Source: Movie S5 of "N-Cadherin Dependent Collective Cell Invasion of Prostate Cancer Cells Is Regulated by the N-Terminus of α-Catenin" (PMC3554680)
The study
The authors culture human prostate cancer cells (PC3, a line from a bone metastasis) inside Matrigel, a soft three-dimensional matrix, and film them to test how cadherin cell-cell adhesion proteins and the associated protein α-catenin affect cell shape and movement.

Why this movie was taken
Parental PC3 cells are mixed in cadherin expression, so the authors derived subclones and chose two to compare. This movie shows PC3n, a subclone selected for higher N-cadherin; another movie shows PC3e, selected for higher E-cadherin. No drug or added construct is mentioned for this clone. The frames are a single greyscale panel that looks like transmitted light (the exact contrast method is not stated), with no fluorescent marker, so cadherin itself is not visible. Cells were filmed after two to three days in Matrigel at 37°C, one frame every 10 min; the printed clock (hour:min) runs from 00:00 to 07:00. Scale bar 20 µm.

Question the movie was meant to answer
What shape do PC3n cells have in 3D Matrigel, and do they move, and if so how?

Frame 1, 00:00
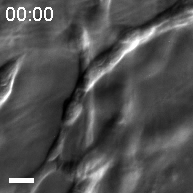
These prostate cancer cells, PC3n, have spent two to three days in Matrigel, a laminin- and collagen IV-rich gel that they grip through integrins. They probably hold one another through cadherins, whose tails bind β-catenin and, through it, α-catenin, the usual coupling to actin. That last link may be weak here: another laboratory found α-catenin protein undetectable in PC-3 cells (PMC3864842), and its level in this clone is not shown. In other systems, E-cadherin favours compact, cohesive clusters, whereas a gain of N-cadherin often goes with a more motile, invasive state (PMC7140612). The movie asks which shape and behaviour this N-cadherin-selected clone adopts; cadherin itself is unlabelled, so junctions must be inferred from how cells associate.

The cells have already left the rounded state and become long and narrow. A slender strand, roughly 10–15 µm wide, crosses the field for well over 100 µm, too long for a typical single PC3 cell, so it is probably several cells aligned end to end, with a plump body, perhaps a separate cell, in its lower half. Thin processes meet or cross it, and blurred neighbours lie at other depths, so the cells form a loose, three-dimensional network instead of a compact ball. The alignment could reflect cell-cell adhesion, shared tracks in the gel, or both. One frame cannot show whether the strand is a stable scaffold or a route along which cells travel.

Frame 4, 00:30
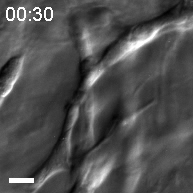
The PC3n cells are already remodelling and appear to use the strand as a route: its overall course persists while material shifts along it. On the upper side branch, a thickened region moves down to the fork by 00:20. By 00:30, a compact, bright segment lies just inside the fork, consistent with one body travelling at about 1 µm/min, though 10-minute steps cannot prove its identity. Meanwhile the strand's upper arm tapers back from the fork, and the plump body lower down becomes slender, probably squeezing along its neighbours.

To the right of the strand, a cell displays a straight process reaching roughly 15 µm farther by 00:30 than at 00:20; this is probably actin-driven protrusion, though part may have tilted into focus. The spindle cell at the left edge thickens behind an almost stationary tip, as if its body is following its front.

Dynamic adhesion to the matrix and neighbouring cells, with myosin contraction, could drive these changes; whether N-cadherin contributes is not visible.

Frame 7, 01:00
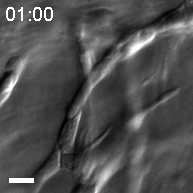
The PC3n cells are migrating in the elongated, mesenchymal style, extending a front first and bringing the body along afterwards. The cell right of the strand shows this best: its process gains about 20 µm by 00:50, then pauses, while its body gathers and advances only about 6 µm. The thin link behind it is no longer continuous, perhaps through rear retraction, perhaps lost from focus. Actin polymerisation probably drives the front, integrins anchor it, and myosin contraction draws the body forward.

On the strand, the compact segment at the fork stretches and its lower end slides about 25 µm down alongside the neighbouring cell, slowing after 00:50. Its upper part now runs far along the main arm, so my suggestion that it came from the side branch is less secure. Another thickening meanwhile descends that branch to the fork, strengthening the idea of a shared route. Neighbours keep contact while shifting, consistent with adhesions that allow sliding.

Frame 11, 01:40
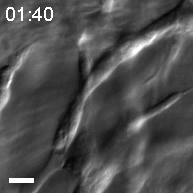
The PC3n cells keep cycling between protrusion, pulling and release, and no longer in one direction along the strand. In the lower strand, the granular cell stays spread down to the lower junction until 01:20. Its end then rounds up and withdraws about 15 µm by 01:40, probably through loss of grip and myosin-driven contraction. The end of the cell above stops descending and backs up toward the fork, so the earlier downward slide was not sustained. A short process and cross-link beside this cell vanish by 01:10, through retraction or loss of focus.

The cell right of the strand resumes extending by 01:10: a fine thread lengthens ahead of its blunter tip by at least 10 µm and reaches the field edge by about 01:30, so its true end can no longer be followed. Its body barely moves meanwhile, so protrusion and body advance remain separate phases, unless the thread belongs to a neighbour reaching back. At the left edge, the spindle cell's front lengthens by roughly 10–15 µm, and a notch separates it from a bulge behind, perhaps a following cell. The side-branch thickening thins by 01:10; whether it joined the strand is unclear.

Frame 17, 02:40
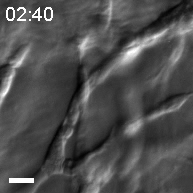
The PC3n cells are exchanging attachments more than they are travelling. In the lower strand, the retracted granular cell extends again: its end narrows to a thin link at the lower junction by 02:10, and a broad, fan-shaped foot spreads there by 02:40. The withdrawal was therefore temporary, probably followed by renewed actin-driven spreading and integrin grip. Between fork and foot, the once-solid strand opens into gaps and rounded lobes by 02:30, perhaps blebs under myosin-generated pressure or neighbours partly separating.

A thin process runs down from the fork by 01:50 and has largely faded by 02:40. From about 02:00, another edge reaches from the lower junction toward the right-hand cell, though it may partly have risen into focus.

The right-hand cell has lost ground: its bright body end slips back about 5 µm while the process ahead of it thickens and bends. Its grip at the rear, or its tension along the process, may have shifted without net advance. At the left edge, the bulge flattens by 02:20 as a sharp new notch opens well nearer the tip, 15 µm or more ahead of the old one. A follower could have moved up behind the leading cell, or a constriction could have shifted along a single cell.

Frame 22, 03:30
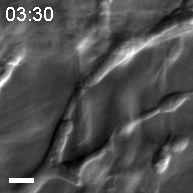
The PC3n cells are shifting bulk along their narrow tracks and loosening one contact without fully breaking it. Between the fork and the lower junction, the upper cell's broad end withdraws to the fork, while the granular cell below shortens from its top and ends in a rounded shoulder by 03:30. Only a thin link still joins them, probably a retraction tether or an adhesion under myosin tension. A blurred process again runs down from the fork from 02:50, so its earlier fading may have been loss of focus.

The right-hand cell's rounded end slims as a granular, spindle-shaped swelling grows farther along its process and stands out by 03:20. Its nucleus and cytoplasm may have moved into the process, or a second cell is using it as a track.

At the left edge, the notch softens by 03:10 without the tip advancing, so a constriction that opens and relaxes within one cell remains possible. Beyond the lower junction a rounded body sharpens, perhaps through focus. At lower right, a cell body comes in from the field edge from 02:50 and is compact by 03:30, when a second compact body sharpens beside it; neither shows a division.

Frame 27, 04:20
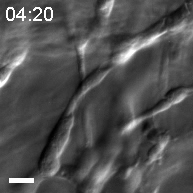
The PC3n cells are refilling a contact that had nearly emptied, so the thin link was a usable connection more than a failing one. From 04:00 a swelling separates from the upper cell's bright body just above the fork. It slides down and stretches out, leaving a thicker, continuous segment against the granular cell by 04:20. It may be a second cell that had overlapped the first, or cytoplasm flowing into the tether. The granular cell's upper shoulder rounds into a brief bleb-like lobe at 04:00. Meanwhile its sideways foot withdraws and its body fills the lower junction, probably by contraction toward its remaining grip.

At lower right, the two compact bodies close up by 03:40 and read as one by 03:50, with a thin process at either end and a short branched one beside them. The joined body becomes lobed at 04:00, then lengthens into a ragged spindle. Two cells overlapping and respreading is likely, but the dark round bodies beside it leave fragmentation possible, and no division is evident.

On the right-hand process, the swelling's inner edge moves outward by roughly 6–8 µm as it flattens, leaving a narrower neck toward the cell body, so this bulk is creeping away from it. The side-branch process thickens toward the fork, though partly perhaps through focus.

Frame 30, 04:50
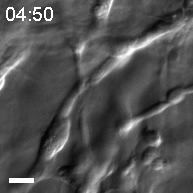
The granular PC3n cell is releasing its lower hold and gathering itself again, repeating the grip-and-withdraw cycle seen earlier. It stays spread to the lower junction at 04:30, tapers by 04:40, then pulls back about 12 µm into a plump spindle, leaving only a thin trailing link. Its upper contact barely moves, so it is probably contracting through myosin toward its firmer attachment, with the neighbouring cell, the matrix or both.

Above it, the refilled segment narrows at the fork, with a slim piece still against the granular cell and a blunt body above. The upper body's bulk has meanwhile spread down toward the fork, suggesting cells or cytoplasm continue to slide along the strand. At the left edge, a notch reopens at 04:30–04:40 and closes by 04:50, another contact or constriction that does not last.

At lower right, the ragged spindle comes apart by 04:50 into an upper and a lower group of small rounded bodies. The two cells that joined there may be separating again, or the material may be fragmenting through cell death; focus could also hide connections. The right-hand swelling becomes more compact, with its neck still joined to the process.

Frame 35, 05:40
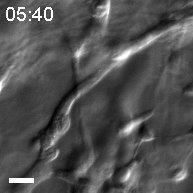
The PC3n cells are now parting at some contacts and bridging others. On the right-hand process, the swelling draws away toward the field edge. The link narrows by 05:10, parts by 05:20–05:30, and the abandoned process shortens by roughly 12 µm by 05:40 while the body behind it stays put. Separation into two bodies favours a second cell using the first as a track, with tension probably overcoming adhesion.

On the strand, the blunt upper body backs away from the fork until 05:10, when a gap also opens at its outer end. For that moment it stands alone as a body about 40 µm long, good evidence that the strand is a chain of separate cells. The slim segment attached to the granular cell meanwhile extends about 25 µm up the arm, restoring apparent continuity by 05:20 at a little under 1 µm/min. The granular cell briefly re-extends its lower end, then by 05:40 becomes rough and lobed, probably as contraction drives blebbing or withdrawal.

At lower right, the lower group gathers by 05:20 into a compact cell that shifts outward and trails a thin process, while the upper body spreads and gains fine links. This favours two cells parting over fragmentation and death.

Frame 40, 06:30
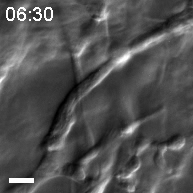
The PC3n cells are converging along pre-existing links. At lower right, a cell enters from the field edge along a thin line already present at 05:40: a narrow front arrives by 06:00, a thicker portion follows by 06:20, and a compact body touches its neighbours by 06:30. This front-then-body order supports mesenchymal crawling on a process or matrix track.

The granular cell pulls in its ragged lower end by 06:10 and finishes with a broad, blunt edge. Above it, the slim segment and the arm past the fork thicken and become granular, so contents or an overlapping cell are probably spreading upward while the brighter upper body stays put. Below it, a flat granular body spreads across the lower junction from 06:00 and gathers toward the right-hand neighbours, perhaps a separate cell. At the left, a broad, soft-edged sheet now spans from the edge cell toward the side branch, with a clear lower margin at 06:10; a cell may be spreading across this gap, though layers rising into focus would look alike.

The right-hand cell's process regrows roughly 15 µm from 05:50 to 06:30, in steps and without body advance, so losing its partner did not end protrusion; renewed actin assembly is likely.

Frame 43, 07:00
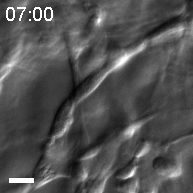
The PC3n cells end the movie still trading grip and release. The granular cell draws in a rounded lobe at its lower corner after 06:40, and by 07:00 its lower margin is ragged and roughly 10 µm higher along one side. Below it, the flat sheet over the lower junction becomes distinct, with a taut concave edge and ruffle-like folds by 07:00. This suggests actin-driven spreading between anchors under tension, by the same cell or an overlapping neighbour.

The right-hand cell's process retracts about 7 µm while its body holds, so the regrowth was not sustained. At lower right, the newly arrived body breaks contact by 06:50 and a thin process reaches the field edge; a rounded body nearby may be the same cell, displaced, or another entering focus. A notch beyond the fork hints at a cell boundary.

Over seven hours these cells stay elongated and motile, moving back and forth along shared tracks with changeable contacts. N-cadherin's role remains untested here.

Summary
PC3n cells in Matrigel act as long, contractile crawlers: probable actin-driven protrusions grip matrix or neighbours, myosin probably pulls the body, and weak contacts release. They are already elongated at 00:00, lying along a branching strand. By 01:00 a cell beside it has extended a process well ahead of its body, while material slides down the strand. The slide then reverses. The granular cell withdraws its lower end by 01:40, re-spreads by 02:40 and withdraws again by 04:50. Its contact with the cell above thins to a link by 03:30, refills by 04:20 and looks continuous again by 05:20; at 05:10 the upper body briefly stands apart at both ends, so the strand is probably a chain of cells. A swelling on the right-hand process, clear by 03:20, moves away, and the link parts by 05:20–05:30. At lower right, two compact bodies meet by 03:50 and part again by 04:50, and another cell arrives by 06:30. At 07:00 the strand remains, with a flat sheet spread at its lower end. No division is evident.

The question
PC3n cells are mainly elongated, spindle-like cells with thin processes, linked in a loose branching network, though some are compact and rounded for a time. They do move: they extend a front, draw bulk after it and retract the rear, often reversing along shared tracks. The frames at 00:00, 03:30 and 07:00 show the shape; 00:30–01:00, 04:00–05:30 and 05:50–06:30 show the movement best. In the study's companion movie, E-cadherin-selected PC3e cells instead form one compact, rounded cluster with short surface spikes, so the clones differ clearly in shape. The mode of movement is only partly answered: unmarked boundaries, changing focus and 10-minute steps obscure cell identity and net travel. Nor can this movie show that N-cadherin causes the behaviour. In another companion movie, N-cadherin knock-down cells still include long spindles among rounder cells, but rearrange less, so elongation may not itself need high N-cadherin. Each comparison is one field, at different cell density.

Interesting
Cells share tracks in both directions. Bulk moves along the strand while its course largely persists, so earlier cells may leave adhesive or remodelled paths, or serve as tracks themselves, as fibroblast processes do for cancer cells in collagen (PMC6342997). I am fairly confident of the traffic, less so of its cause. Mixed-colour membrane labels, labelled laminin and protease inhibition would separate cells sliding over cells from tracks in the gel.

Protrusion is poorly coupled to travel. The right-hand cell's process shortens, regrows and shortens again, yet its body ends about 8 µm behind its 01:40 position, most of that loss coming before 02:40 or as a slow drift later. It may be probing without enough traction or rear release. I am moderately sure; LifeAct imaging with myosin or Rho-kinase inhibition would test this.

Contacts form and part easily. One explanation is a weak junction-to-actin link: α-catenin was undetectable in PC-3 cells elsewhere (PMC3864842), and in a companion movie α-catenin over-expressing PC3 cells are mostly rounded and rearrange little. Confidence is low, since α-catenin in this clone is not shown; staining it and restoring it in PC3n would test the idea.

Spreading recurs at the lower junction. A concave edge is there in most frames, and broad sheets form by 02:40 and 07:00, suggesting a durable or stiffer anchor. Confidence is low to moderate, as different cells may be involved. Paxillin-GFP, embedded beads and laser cutting of the edge could reveal adhesion and tension.

